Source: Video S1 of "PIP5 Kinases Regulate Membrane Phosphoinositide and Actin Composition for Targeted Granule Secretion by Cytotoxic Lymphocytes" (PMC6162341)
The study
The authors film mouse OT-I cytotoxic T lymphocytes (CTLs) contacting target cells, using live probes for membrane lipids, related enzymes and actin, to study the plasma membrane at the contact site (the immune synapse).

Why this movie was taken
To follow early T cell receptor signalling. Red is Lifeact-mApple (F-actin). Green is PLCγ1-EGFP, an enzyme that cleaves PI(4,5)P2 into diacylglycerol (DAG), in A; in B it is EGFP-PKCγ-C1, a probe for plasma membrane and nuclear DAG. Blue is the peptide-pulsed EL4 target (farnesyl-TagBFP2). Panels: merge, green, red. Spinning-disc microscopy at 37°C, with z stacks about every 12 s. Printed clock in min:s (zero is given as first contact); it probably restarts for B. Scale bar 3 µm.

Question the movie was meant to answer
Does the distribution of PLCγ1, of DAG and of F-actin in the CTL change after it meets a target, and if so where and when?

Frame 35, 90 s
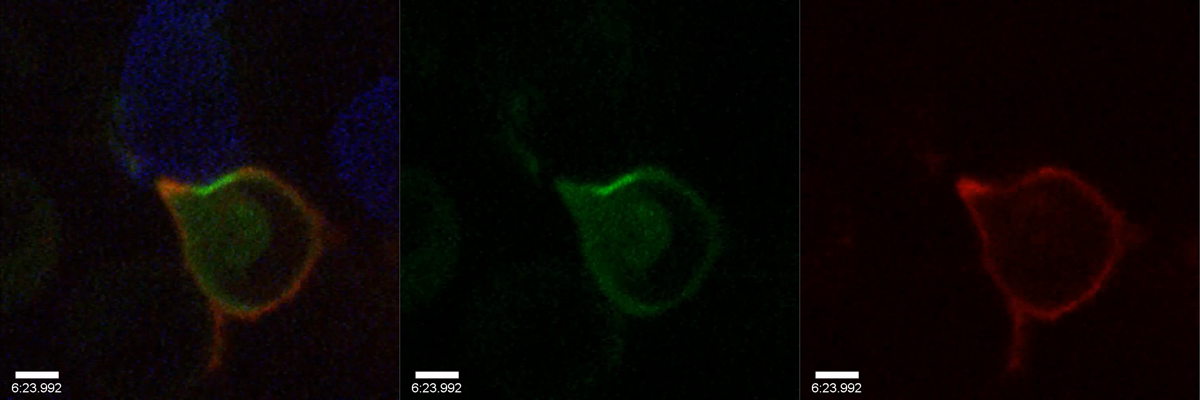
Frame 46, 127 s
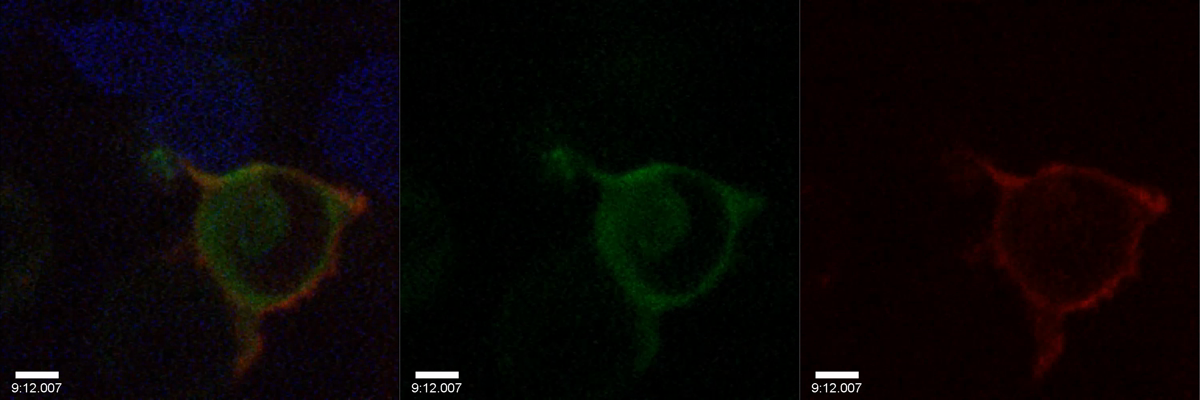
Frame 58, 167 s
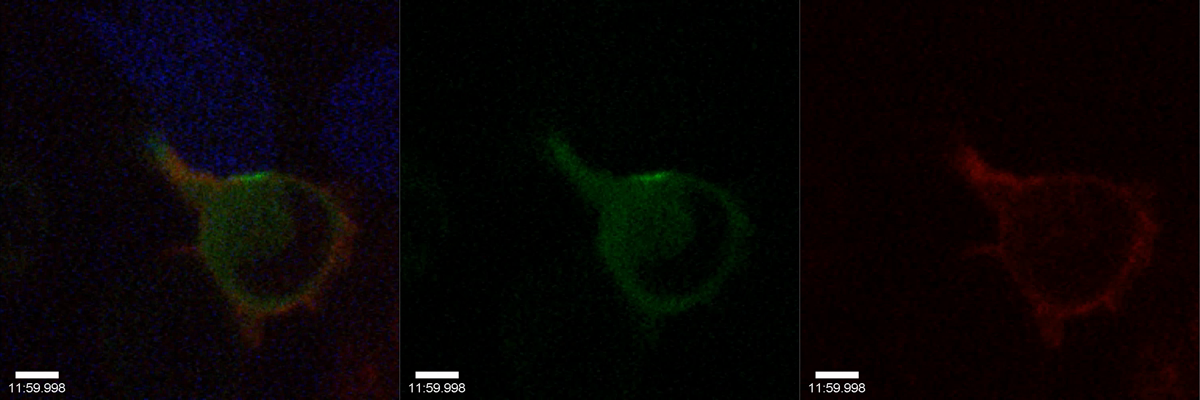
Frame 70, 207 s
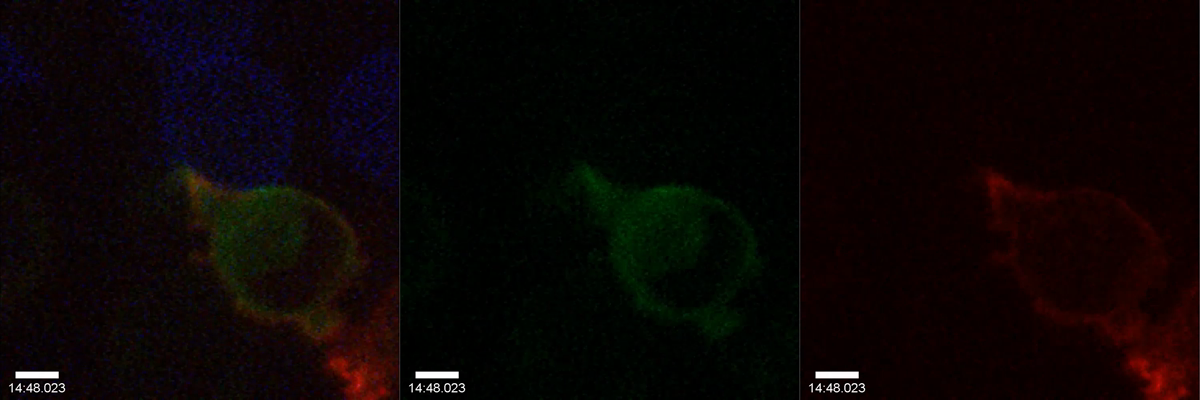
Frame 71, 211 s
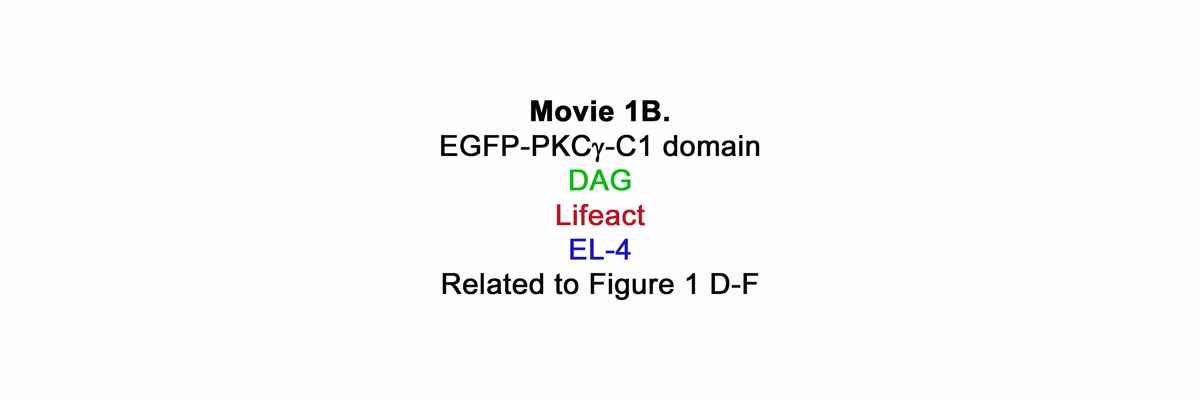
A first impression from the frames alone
PLCγ1 signalling re-ignites after a lull without the cell leaving its target. Seen: the band is almost lost by 9:12, then returns as a short streak from about 10:00, lengthens by 11:36 and is strongest near 12:00, while the cytoplasm does not brighten. Inference: one CTL can run separate PLCγ1 bouts at one contact, through renewed peptide–MHC engagement, a refractory period ending, or PI(4,5)P2 being resupplied. The background does not mention repeat bouts.

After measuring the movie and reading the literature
Fading signalling patch briefly rebrightens; second bout unproven
In one killer T cell filmed in one optical slice, the fading patch of a signalling enzyme at its target dimmed without vanishing and then grew brighter at its peak for about two minutes, while most measures of its total amount stayed level, so a second bout of signalling is not shown.

The test that would decide this finding, summing PLCγ1 over the whole contact in the z stack, cannot be run: the movie shows one slice of one cell (1 rebound in 1 cell), and no other movie carries PLCγ1.

The first reader saw the band almost disappear at 9:12, return by 12:00, and proposed a second signalling bout.

The peak does rebound. It falls from 173 at 7:12 to 70 at 9:36 and reaches 113 at 12:00. All five images from 10:24 to 12:00 are brighter at the peak than the three trough images, by 40% on average, while cytoplasm is steady. But the band is never lost, staying above three times cytoplasm, and it does not lengthen: about 3.4-3.9 um until 11:36, then 2.9.

Whether more PLCγ1 arrived depends on the measure. Six of seven whole-contact sums show no clear rise (-17 to +12%); the one referenced to neighbouring cortex rises 29%, and the brightest 2 um gains 26%. Width is also mixed: one measure halves, one narrows only from 11:12, one does not narrow. Blurring the 12:00 image reproduces the trough's peak and width, but blurring the 11:12 image makes it too wide.

My reading, at about 0.65, is a single decaying patch whose remnant is redistributed within or through the slice. The cause (tilt, depth or compaction between the actin spots seen at 10:00-10:48) is untested. The paper fits this: mean patch loss is 708+-108 s (n = 13; Fig 7), so a patch at 12 minutes is ordinary. Its Fig 1A slice at 11:12 has no streak where the movie has one, from which I infer that the slice matters. A modest real addition remains possible, about 0.2. Renewed TCR engagement, a refractory period and PI(4,5)P2 resupply are all untested, and PLCγ1 presence is not activity, as the authors say.

The paper reports part of this: PLCγ1 diminishes by 11:12, then small puncta re-appear as cells dissociate. It does not describe the earlier trough, and Fig 1 skips it. The nearest outside result is PMC5964120, where PLCγ1-positive microclusters brighten when vesicles arrive. What is left is a one-cell, one-slice rebrightening, of low interest until stacks are summed.

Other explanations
1) Modest genuine extra PLCγ1 recruitment at the same contact (~0.2). For: flank-referenced total +29%, strip +26%, peak +40%. Against: 6 of 7 totals show no clear rise; one slice only; recruitment is not activity (paper's caveat). Renewed peptide-MHC engagement, refractory period or PI(4,5)P2 resupply are all untested: no DAG, calcium or perturbation in this cell.
2) Optical tilt or depth alone (inside the best group, ~0.35). For: blur test at 12:00, figure/movie mismatch. Against: blur test at 11:12, widths in checks.
3) Compaction between actin-rich edges (inside the best group, ~0.3). For: Lifeact spots flank the streak at 10:00-10:48. Against: the right-hand spot fades by 11:36 while the streak is at its brightest by 12:00; length is about flat until 11:36.
4) The authors' late puncta at dissociation (~0.1). For: their sentence. Against: a line rather than puncta, target still apposed, and it starts before 11:12.
5) Gain, bleaching, splice, duplicates (~0.05): cytoplasm stable, clock regular.

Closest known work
PMC6162341 (source, opened): same cell; late PLCγ1 puncta and ~12-min patch; the trough and rebrightening from 9:36 to 12:00 are not described.
PMC5964120 (passages opened), nearest outside paper: Jurkat cells on stimulatory glass; microcluster components oscillate, and PLCγ1-positive clusters show similar trends when VAMP7 vesicles arrive. Same: signal re-rises within a continuing contact. Differs: single microclusters, TIRF, no CTL-target patch.
PMC7084896 (passages opened): calcium and membrane-potential oscillations in conjugated T cells; no PLCγ1.
PMC7614748 (passages opened): TCR shed in DAG-rich ectosomes terminates signalling; no second bout in passages read.
PMC4448150 (passages opened): second wave of vesicular TCR at centrosome docking, earlier.
PMC6470250 (passages opened): authors' review; no repeat bout in passages read.
Left as new: only a one-cell, one-slice rebrightening before the paper's stated reappearance.

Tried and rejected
Distal-cortex normalisation dropped: segmentation swelled and a neighbour entered. My first claim that the total 'never climbs more than ~15%' depended on one threshold; seven versions now range from -17% to +29%. My first claim that thickness halves holds for one width measure of three. Whole-cell refocus is unlikely: the distal green cortex does not narrow. Gain and bleaching rejected. Positive control: the sums follow the known decay (58k at 5:36 to 7.6k at 14:48), and a similar measure follows the DAG rise and fall in part B. PMC5559056 was not available; PMC7921939 gave no PLC match. Searches found no direct report of repeat PLCγ1 bouts at one CTL contact, which is not proof of absence.

